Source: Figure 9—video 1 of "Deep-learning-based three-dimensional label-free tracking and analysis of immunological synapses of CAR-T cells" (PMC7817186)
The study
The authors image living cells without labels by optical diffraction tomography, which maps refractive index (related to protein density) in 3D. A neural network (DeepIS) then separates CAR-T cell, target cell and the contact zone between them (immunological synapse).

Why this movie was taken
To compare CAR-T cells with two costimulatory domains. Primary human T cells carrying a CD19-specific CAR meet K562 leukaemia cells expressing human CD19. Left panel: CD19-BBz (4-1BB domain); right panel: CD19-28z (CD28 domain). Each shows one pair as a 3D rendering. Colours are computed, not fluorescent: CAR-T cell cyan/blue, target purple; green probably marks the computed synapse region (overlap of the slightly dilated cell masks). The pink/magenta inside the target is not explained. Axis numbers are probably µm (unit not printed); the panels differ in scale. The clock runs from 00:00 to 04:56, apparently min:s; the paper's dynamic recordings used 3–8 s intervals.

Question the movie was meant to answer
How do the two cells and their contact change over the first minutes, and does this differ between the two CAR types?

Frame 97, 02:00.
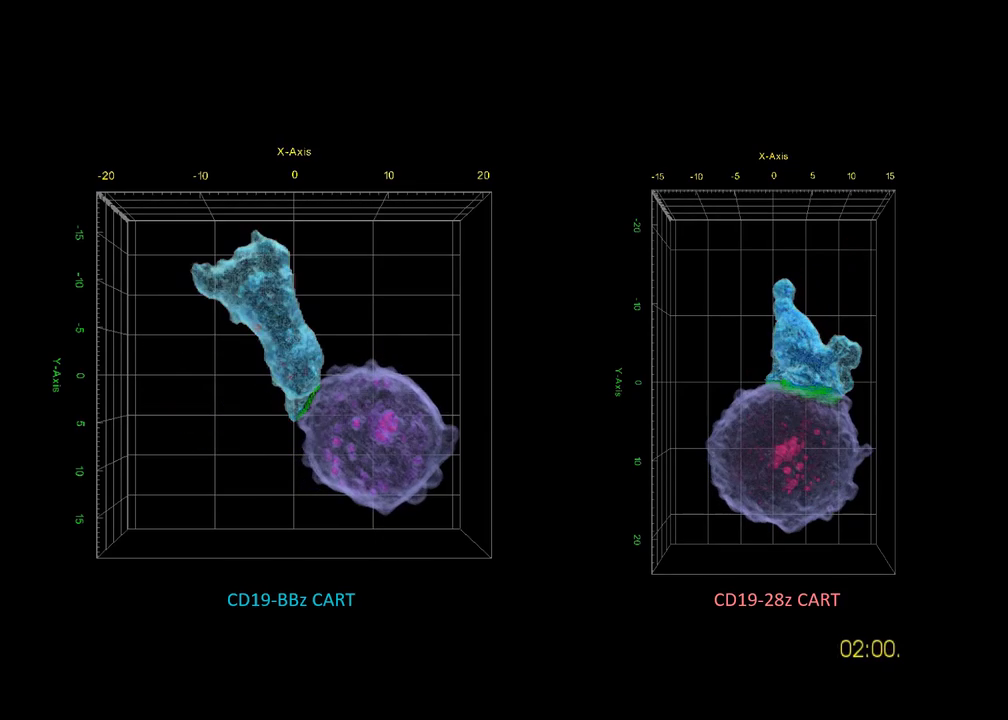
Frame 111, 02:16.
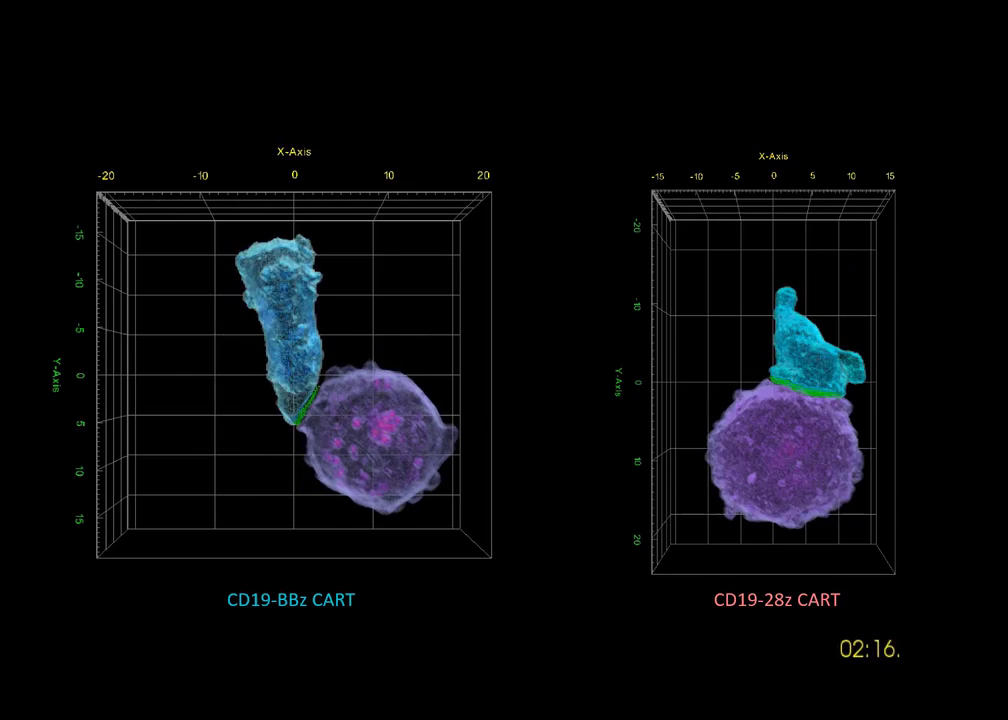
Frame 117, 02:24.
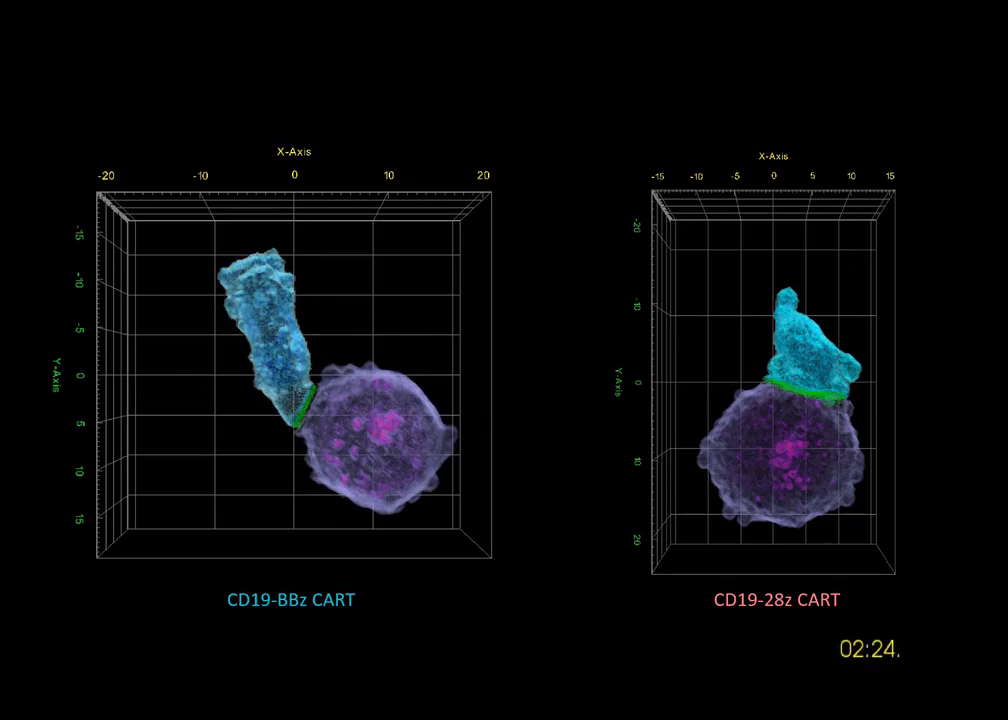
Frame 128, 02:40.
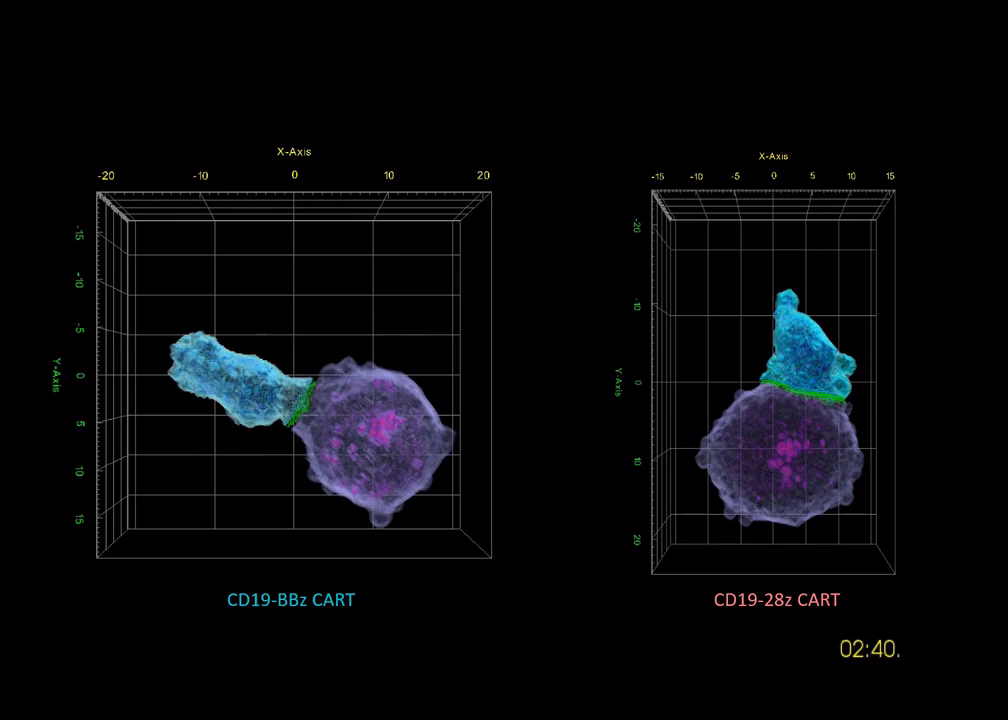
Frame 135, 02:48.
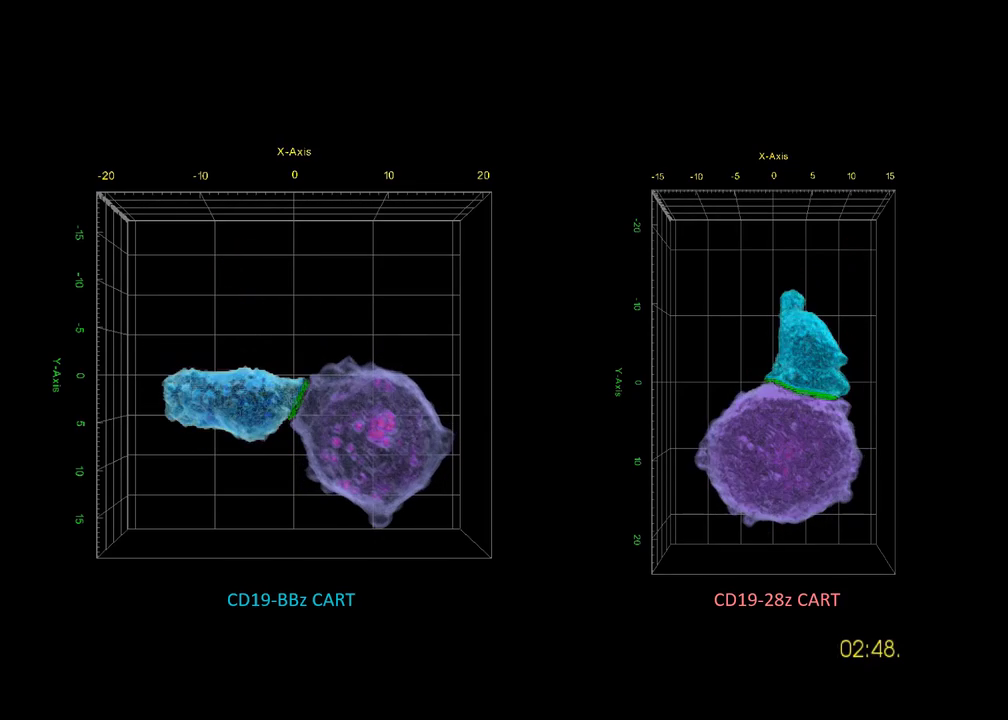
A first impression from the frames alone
Switch-like transition in the BBz cell: several behaviours change together at about 2:16-2:40. In the frames, the cell is near its longest (about 20 µm) with a broad ruffled free end at 2:08-2:16. Over the next three or four 8 s steps the swing reverses, the free end loses its fan and becomes blunt, the body shortens, and an organelle-poor foot flares at the contact. The notes describe these one by one; their near-coincidence suggests one change of state from motile to committed. A calcium-triggered stop signal, or a contact-size threshold near 5 µm, would fit. The 28z cell shows no comparable step and compacts gradually. The trigger is inference, tilt in depth could exaggerate the shortening, and there is only one cell.

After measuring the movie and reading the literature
One CAR-T cell rounds up in staggered steps
One CAR-T cell that had swung about on its target by a narrow tip for two minutes lost its ruffled end, shortened and then widened its contact over about a minute, but the changes are staggered, and a CAR-T cell standing apart from a target without the antigen rounds up in a similar way.

What could not be tested comes first: there is no calcium or actin signal, no 3D volume, and only one BBz cell is rendered. A claim about a trigger or commitment is therefore untested. The one general test available, whether the same order occurs in other pairs, came out against it: contact growth after the onset of shortening is seen in 1 of 4 CD19-positive pairs.

In that one cell the change is real. For two minutes it holds the leukaemia cell by a narrow tip while a broad ruffled end sweeps about; it ends compact on a wide contact. Length breaks at 128 s and swing reverses at 136 s, roundness breaks at 136 s, and the paper's slow BBz area curve, probably this cell, turns up at about 152 s. This cluster supports the reader. But the fan peaks and begins to narrow at 112 s, the length falls as an 80 s ramp, and the contact widens visibly only after 168 s. In resampling, contact area lagged length by 24 s (8-48); using the projected contact edge the lag is not secure.

Tilt matters in a projection. A reversible dip at 24-48 s is probably tilt, and a volume proxy falls 34% from 112 to 168 s, which fits tilt or loss of the flat fan. Against tilt as the main cause, the cell's middle thickens at least as much as constant volume predicts and it stays short.

Rounding is not proof of commitment. In the CD19-negative movie, 1 of 1 CAR-T cell elongates and then becomes a sphere between about 2:35 and 3:45, 5-7 µm from the target, along a circularity curve close to that of the BBz cell. It had passed within about 0.5 µm of the target at 30-55 s, so earlier touch is possible, but CD19 was absent. In the CD19-positive Fig 8 video 2 the contact edge reaches about 94 px while roundness is still 0.50, and rounding follows later; the 28z cell has the same contact-first order. A size trigger near 5 µm is disfavoured, since area reached 18 µm² at 112 s and then fell.

The likeliest account is delayed arrest with loss of polarity and contact spreading. A two-minute lag before all-or-none spreading is published, as are uropod retraction on targets and antigen-free calcium-linked pauses. The source paper plots area, where 4 of 5 BBz cells show no such delay, and does not describe the shape changes. What is left is a single-cell description.

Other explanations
1. Antigen-independent rounding (spontaneous, or linked to temperature, plating or light), which then lets the contact spread; about 22%. For: the CD19-negative cell rounds at a similar movie time and pace. Against: the authors report no phototoxicity at 11.46 mW/cm²; the Fig 8 video 2 cell starts round and elongates over its first 4 min. Only 1 such cell seen.

2. Tilt in depth as the main cause; about 9%. For: projected area squared over length falls from 559 to 369 µm³ between 112 and 168 s, which constant-volume compaction of a cylinder does not predict; tilt or loss of a flat fan would do it. The earlier dip at 24-48 s, with area loss and full recovery, is probably tilt. Against: mid-width increases and the cell stays short to 296 s.

3. Segmentation losing the thin fan; about 4%. For: boundary error about 0.6 µm. Against: the decline is smooth over many steps.

4. Contact-size threshold near 5 µm: disfavoured, not formally tested. Area was 14-18 µm² (equivalent diameter 4.2-4.8 µm) around onset, but had already reached 18 µm² at 112 s and then fell (digitised values). The 28z contact passed 6 µm at 24 s without rounding for about 80 s or more.

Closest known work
Nearest: PMC4657482 (opened). Jurkat cells on pMHC surfaces make short contacts through a ~2 min lag, then spread in an all-or-none burst, read as a decision. Same: length of lag and burst of contact growth. Differs: TCR, flat surface, initially round cells. Left as new: only the shape sequence on the far side of a CAR-T cell, in one cell.

PMC4448150 (opened): CTLs gradually retract the uropod after meeting a target; contact remodels within 1 min. Same motile-to-conjugate change; TCR mouse CTLs.

PMC2707003 (opened): NK cells change between asymmetric migration and symmetric spreading with a stop signal. Different cell and receptors.

PMC5747518 (opened): antigen-free pauses in T cells coincide with Orai1 calcium signals; cites Negulescu 1996 for immobilisation and rounding of T cells on B cells.

PMC12265740 (opened, only a short record available): CAR signalling from protrusions; no shape terms found.

PMC7817186: source paper (opened).

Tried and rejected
- Green-pixel contact measure failed when rendering brightness changed; replaced by the boundary shared by the cell masks. That boundary reads 2.6-4 µm when the published area is near zero, so it overestimates early contact.
- Lag correlation to match curve and cell was uninformative.
- Rendering colour changes were not used as biology.
- Fig 8 video 3 mask is unreliable late (gap collapses to 1 px), so only images were used; no numbers claimed.
- First breakpoint script failed on syntax, rerun as a check.
- Statement that the CD19-negative cell never neared its target was withdrawn after measuring an approach to 4 px.
- The order fan, then shortening, then contact as a general sequence was withdrawn: 1 of 4 pairs.

